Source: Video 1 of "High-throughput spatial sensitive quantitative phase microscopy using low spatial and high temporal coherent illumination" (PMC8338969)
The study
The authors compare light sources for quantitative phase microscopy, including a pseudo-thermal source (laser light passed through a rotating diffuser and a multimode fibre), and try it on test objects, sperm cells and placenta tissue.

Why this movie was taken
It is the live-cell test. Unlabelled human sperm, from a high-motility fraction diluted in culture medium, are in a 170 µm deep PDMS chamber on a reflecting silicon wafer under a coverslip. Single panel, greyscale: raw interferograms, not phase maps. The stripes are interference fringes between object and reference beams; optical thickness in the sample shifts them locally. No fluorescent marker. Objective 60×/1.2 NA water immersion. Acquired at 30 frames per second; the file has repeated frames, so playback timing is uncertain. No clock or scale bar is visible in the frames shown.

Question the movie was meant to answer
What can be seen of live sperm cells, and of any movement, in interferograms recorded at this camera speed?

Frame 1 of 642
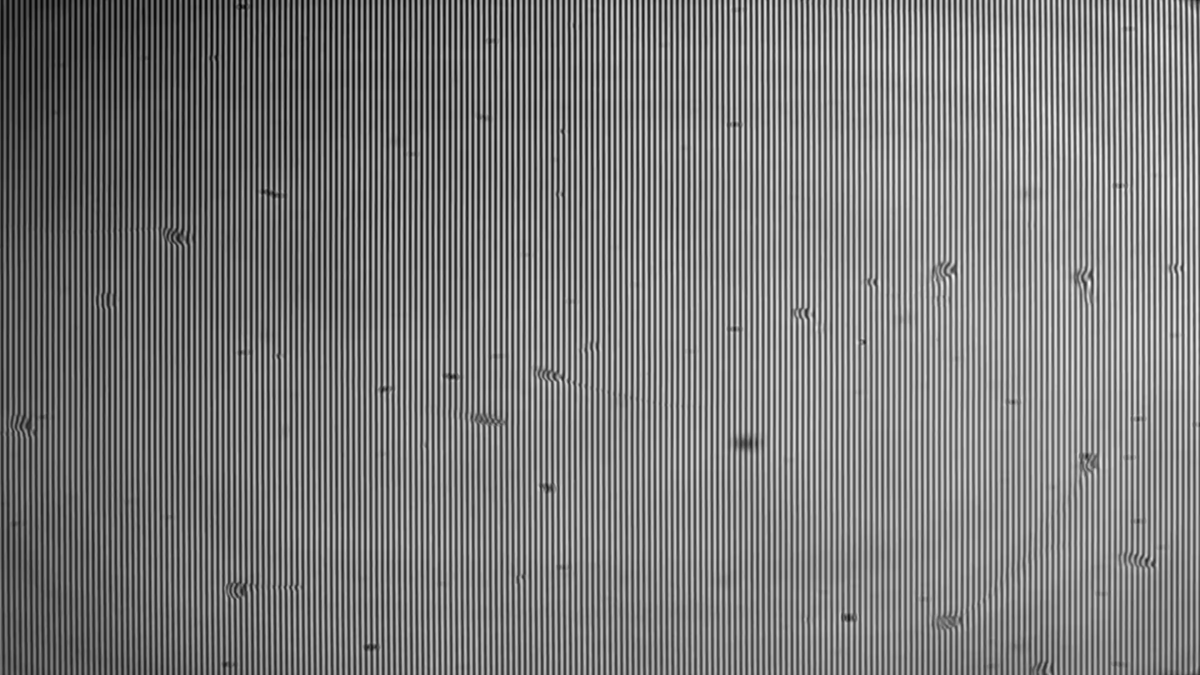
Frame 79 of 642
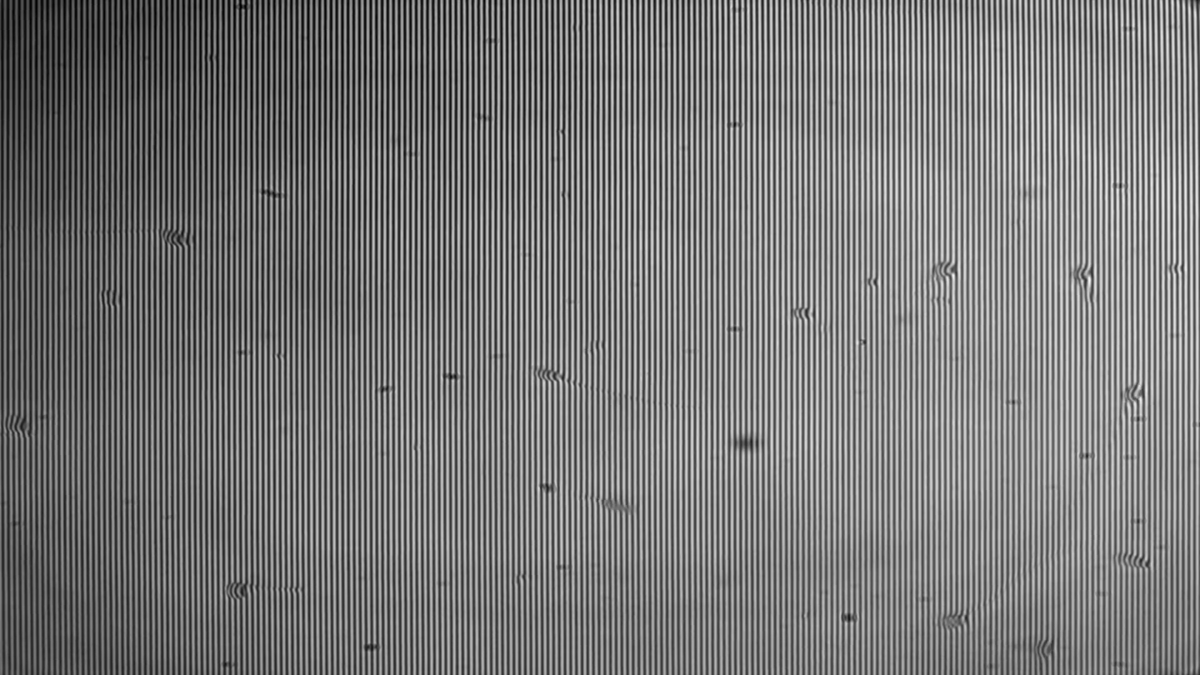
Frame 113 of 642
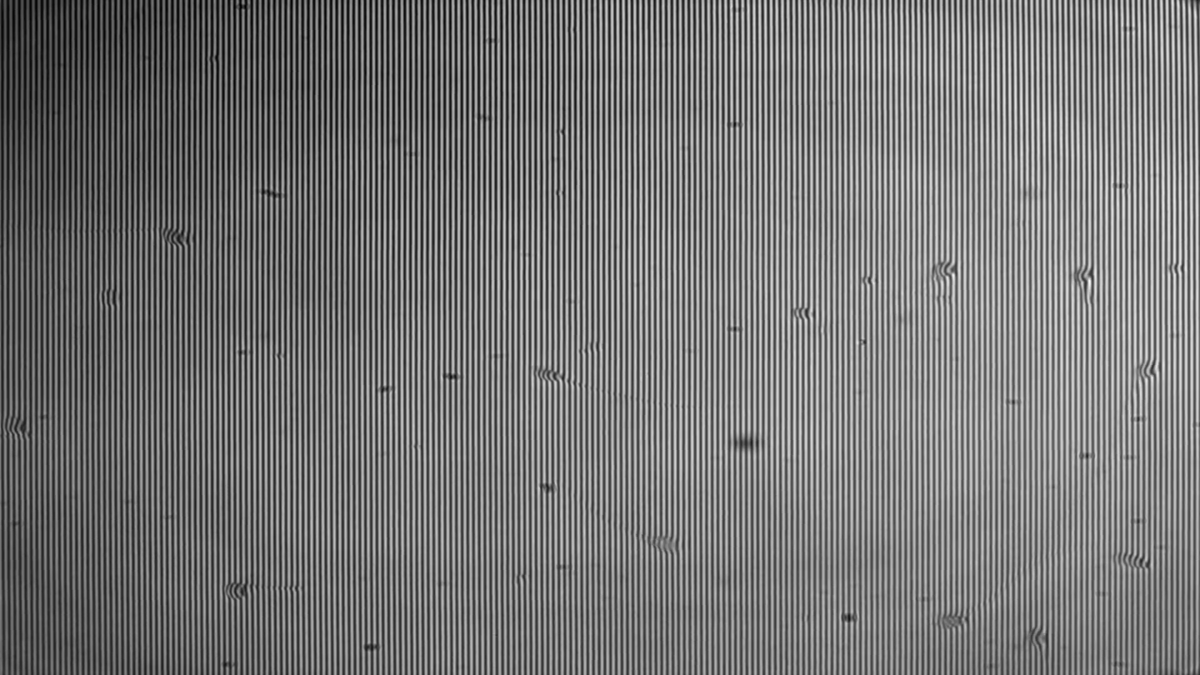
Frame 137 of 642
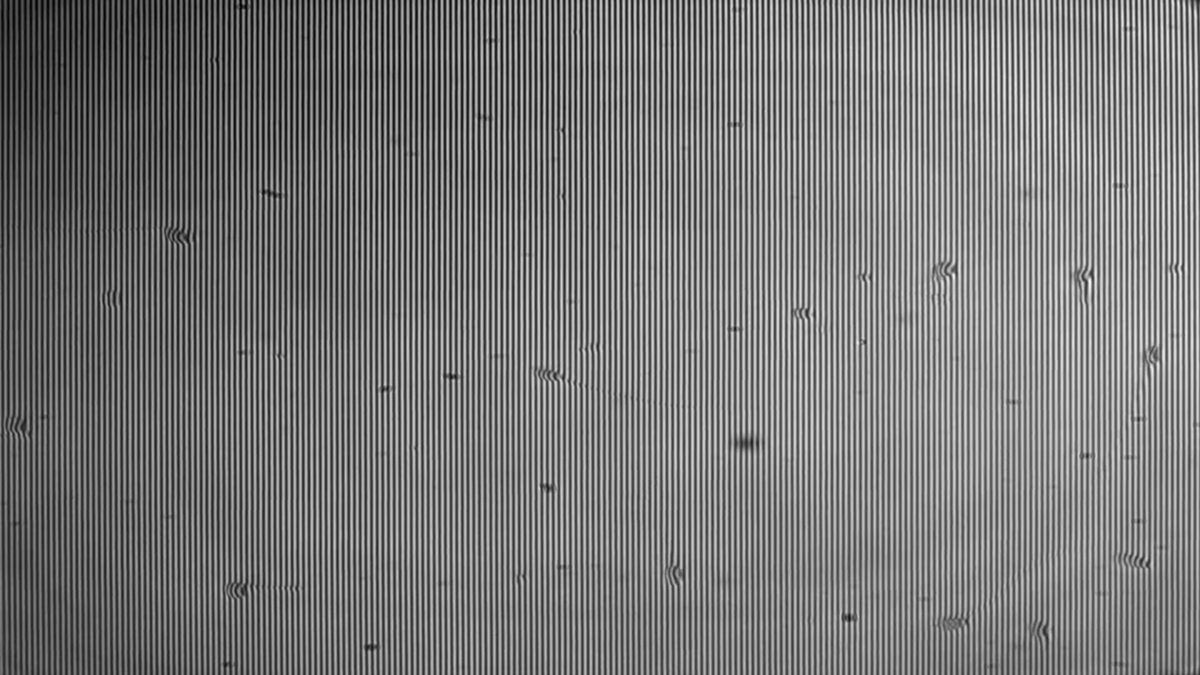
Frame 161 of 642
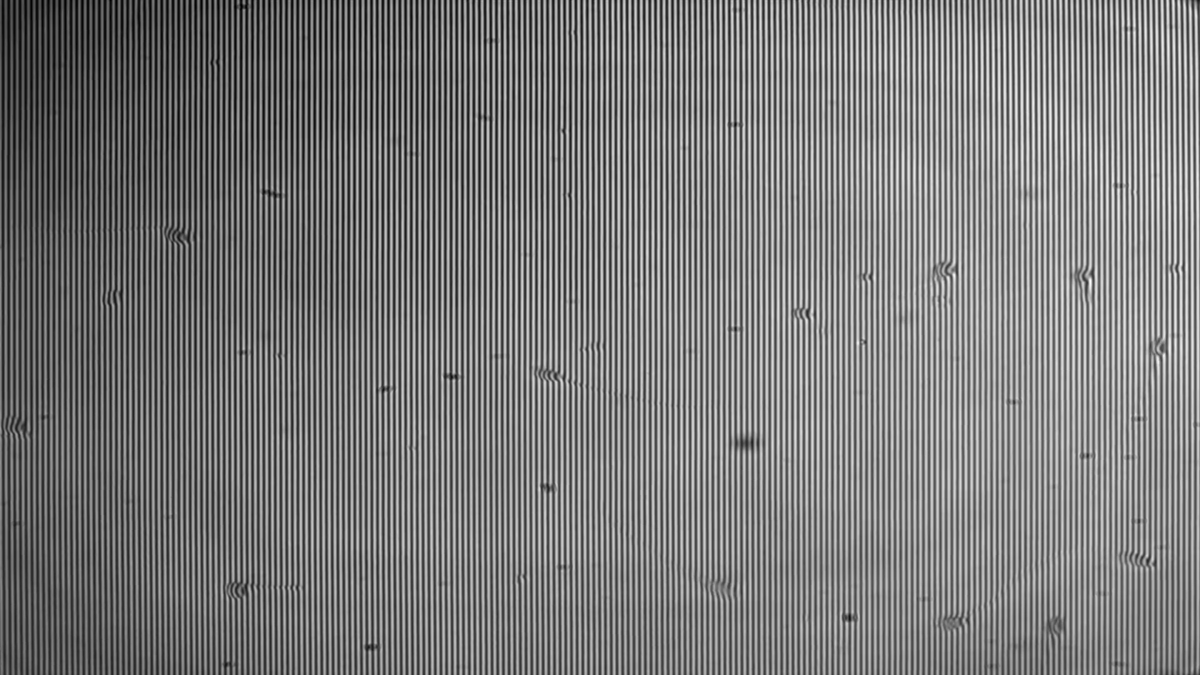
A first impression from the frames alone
One swimmer loses speed progressively, beginning well before it reaches the small round body. Seen, by rough contact-sheet positions: this head covers most of its distance early. Its net advance per frame falls by about half between frames 1-79 and 199-259, then falls again by about half or more while it is beside the fixed round body and along the border. The notes link the slowing to the body, but the decline starts while the cell is still several head lengths below it. The weaving sperm and the lower-right cell show no matching decline over the same frames, so repeated video frames or a global cooling of the chamber do not readily explain it. Inference: the flagellum may be losing thrust in this one cell (ATP supply, local light damage), the head may be picking up drag or adhesion at a surface, or the cell may be turning out of plane so that its projected speed falls. The body could add a second, later slowdown.

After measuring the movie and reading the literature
One sperm slows before reaching a small body
One of four swimming human sperm in a single recording slows from about 18 to 9 micrometres per second while still tens of micrometres from a small round body, and slows again on reaching it; its tail beat is weaker later on, but whether that causes the slowing is untested.

What cannot be tested comes first. This is one cell of four, in one recording at 30 frames per second, with no height measurement and no replicate. The cause of the slowing therefore stays open.

The slowing itself is real. After recovering the phase from the fringes and correcting the movie's vertical squash, the right-edge sperm swims at 19 then 16 um/s in its first 80 file frames, falls to a noisy plateau of about 8-11 um/s (frames 121-279), and then to 4.4 and 2.3 um/s. The first reader's two halvings hold, but as two steps rather than a smooth decline. The first is visible 40 um from the small round body and reaches the plateau at 28 um; the second coincides with the outlines meeting. After frame 380 the border clips the head.

The other three do not match. The lower cell creeps without trend, the second swimmer holds 28-43 um/s, and the weaver dips and recovers. Static objects stay put and kept frames are not repeated. Turning out of plane would need some 50 um of depth change, yet head length and tail visibility persist.

The tail gives a partial clue. Close behind the head, the sideways excursion falls from 0.68 to 0.20 um across the track, against a static floor of 0.04-0.05, and head rocking moves to lower frequencies. The lower cell, slow all along, keeps a strong beat. This favours a weakening beat in the right cell over drag with normal drive.

But the match to speed is loose. With stricter sampling, most of the tail's fall comes between the first two bins, before most of the speed loss. Without the first bin, the pre-contact correlation is only 0.06-0.26 by standard deviation, and robust versions scatter from -0.28 to 0.99. The 60 px row shows no further fall after its second bin, total head rocking does not shrink, and beats above 15 Hz alias.

I therefore put reduced flagellar drive at about 45% for the first slowdown and surface adhesion or wall drag at about 40%. Contact with the body probably adds the second (75%), from one encounter. Energy supply, calcium and light injury are untested.

The source paper's passages, its one sperm figure and its phase movie report no tracks or speeds; the phase movie is the same recording. The nearest paper I opened describes bull sperm slowing near a surface with a smaller wave, while human sperm sped up. What is left as new is one cell's two-step speed record: sound, but ordinary.

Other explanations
1. Surface adhesion or wall drag, possibly damping the beat: about 40% for the first slowdown. For: bull sperm within 1 um of a surface are about half as fast with a smaller wave; the lower cell is slow with a strong beat, as drag would give. Against: human sperm were about 50% faster in that mode and showed it only above 20 mPa.s; no height measurement here.
2. Ordinary fluctuation of one cell's speed, cause unspecified: about 10%. For: the weaver also dips from 24-27 to 18 and recovers; bins are noisy. Against: the right cell's fall is larger and does not recover by frame 279.
3. Turning out of plane: under 5%. Holding 16-19 um/s in 3D while showing 9 needs about 13 um/s vertically, some 50 um in 4 s (arithmetic), far beyond a 1.2 NA focal depth; head length stays 6.7-7.9 um and the tail stays visible. No refocusing was done.
4. Repeated frames, stage drift, cooling, flow: under 5%.
5. Vertical squash: real but corrected; fall seen either way.
6. Body causes both falls: under 5%; the first is 28-40 um away.
7. Light damage: untested. The other three swimmers under the same beam do not decline in the same lasting way.

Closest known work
PMC4667638 (opened), nearest: bull sperm close to a surface swim about 50% slower with smaller flagellar amplitude and nearly unchanged beat-cross frequency. Same: slower with a smaller beat. Differs: species, high-viscosity requirement in human sperm, which get faster; height not measured here.
PMC4354980 (opened): mouse sperm attach transiently; beat frequency changes little on release. Same: seconds-scale change in progress of one cell. Differs: no full attachment is seen here before the body.
PMC5397839 (opened): 633 nm light raises sperm speed; no single-cell decline in passages read.
PMC5680276, PMC8159377 and PMC6401136: search abstracts only.
Left as new: one human cell's two-step speed record with a partial beat record. No new mechanism.

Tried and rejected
Tracking in the phase movie was dropped because unwrapping errors break the head in some frames. The first demodulation gave no output; the first tracking run failed, apparently from a wrong seed corrected after a check. Heading-rotated tail profiles lost the tail at the border and were replaced by rows below the head, then by perpendicular sampling as a check. That check weakened my earlier claim that beat follows speed bin by bin, which I withdraw. Head-area flicker gave no clean rhythm. Numerical refocusing was not attempted. Speeds after about frame 380 discarded. Lower-cell tail bins near frames 441-481 are contaminated by another object crossing the row.

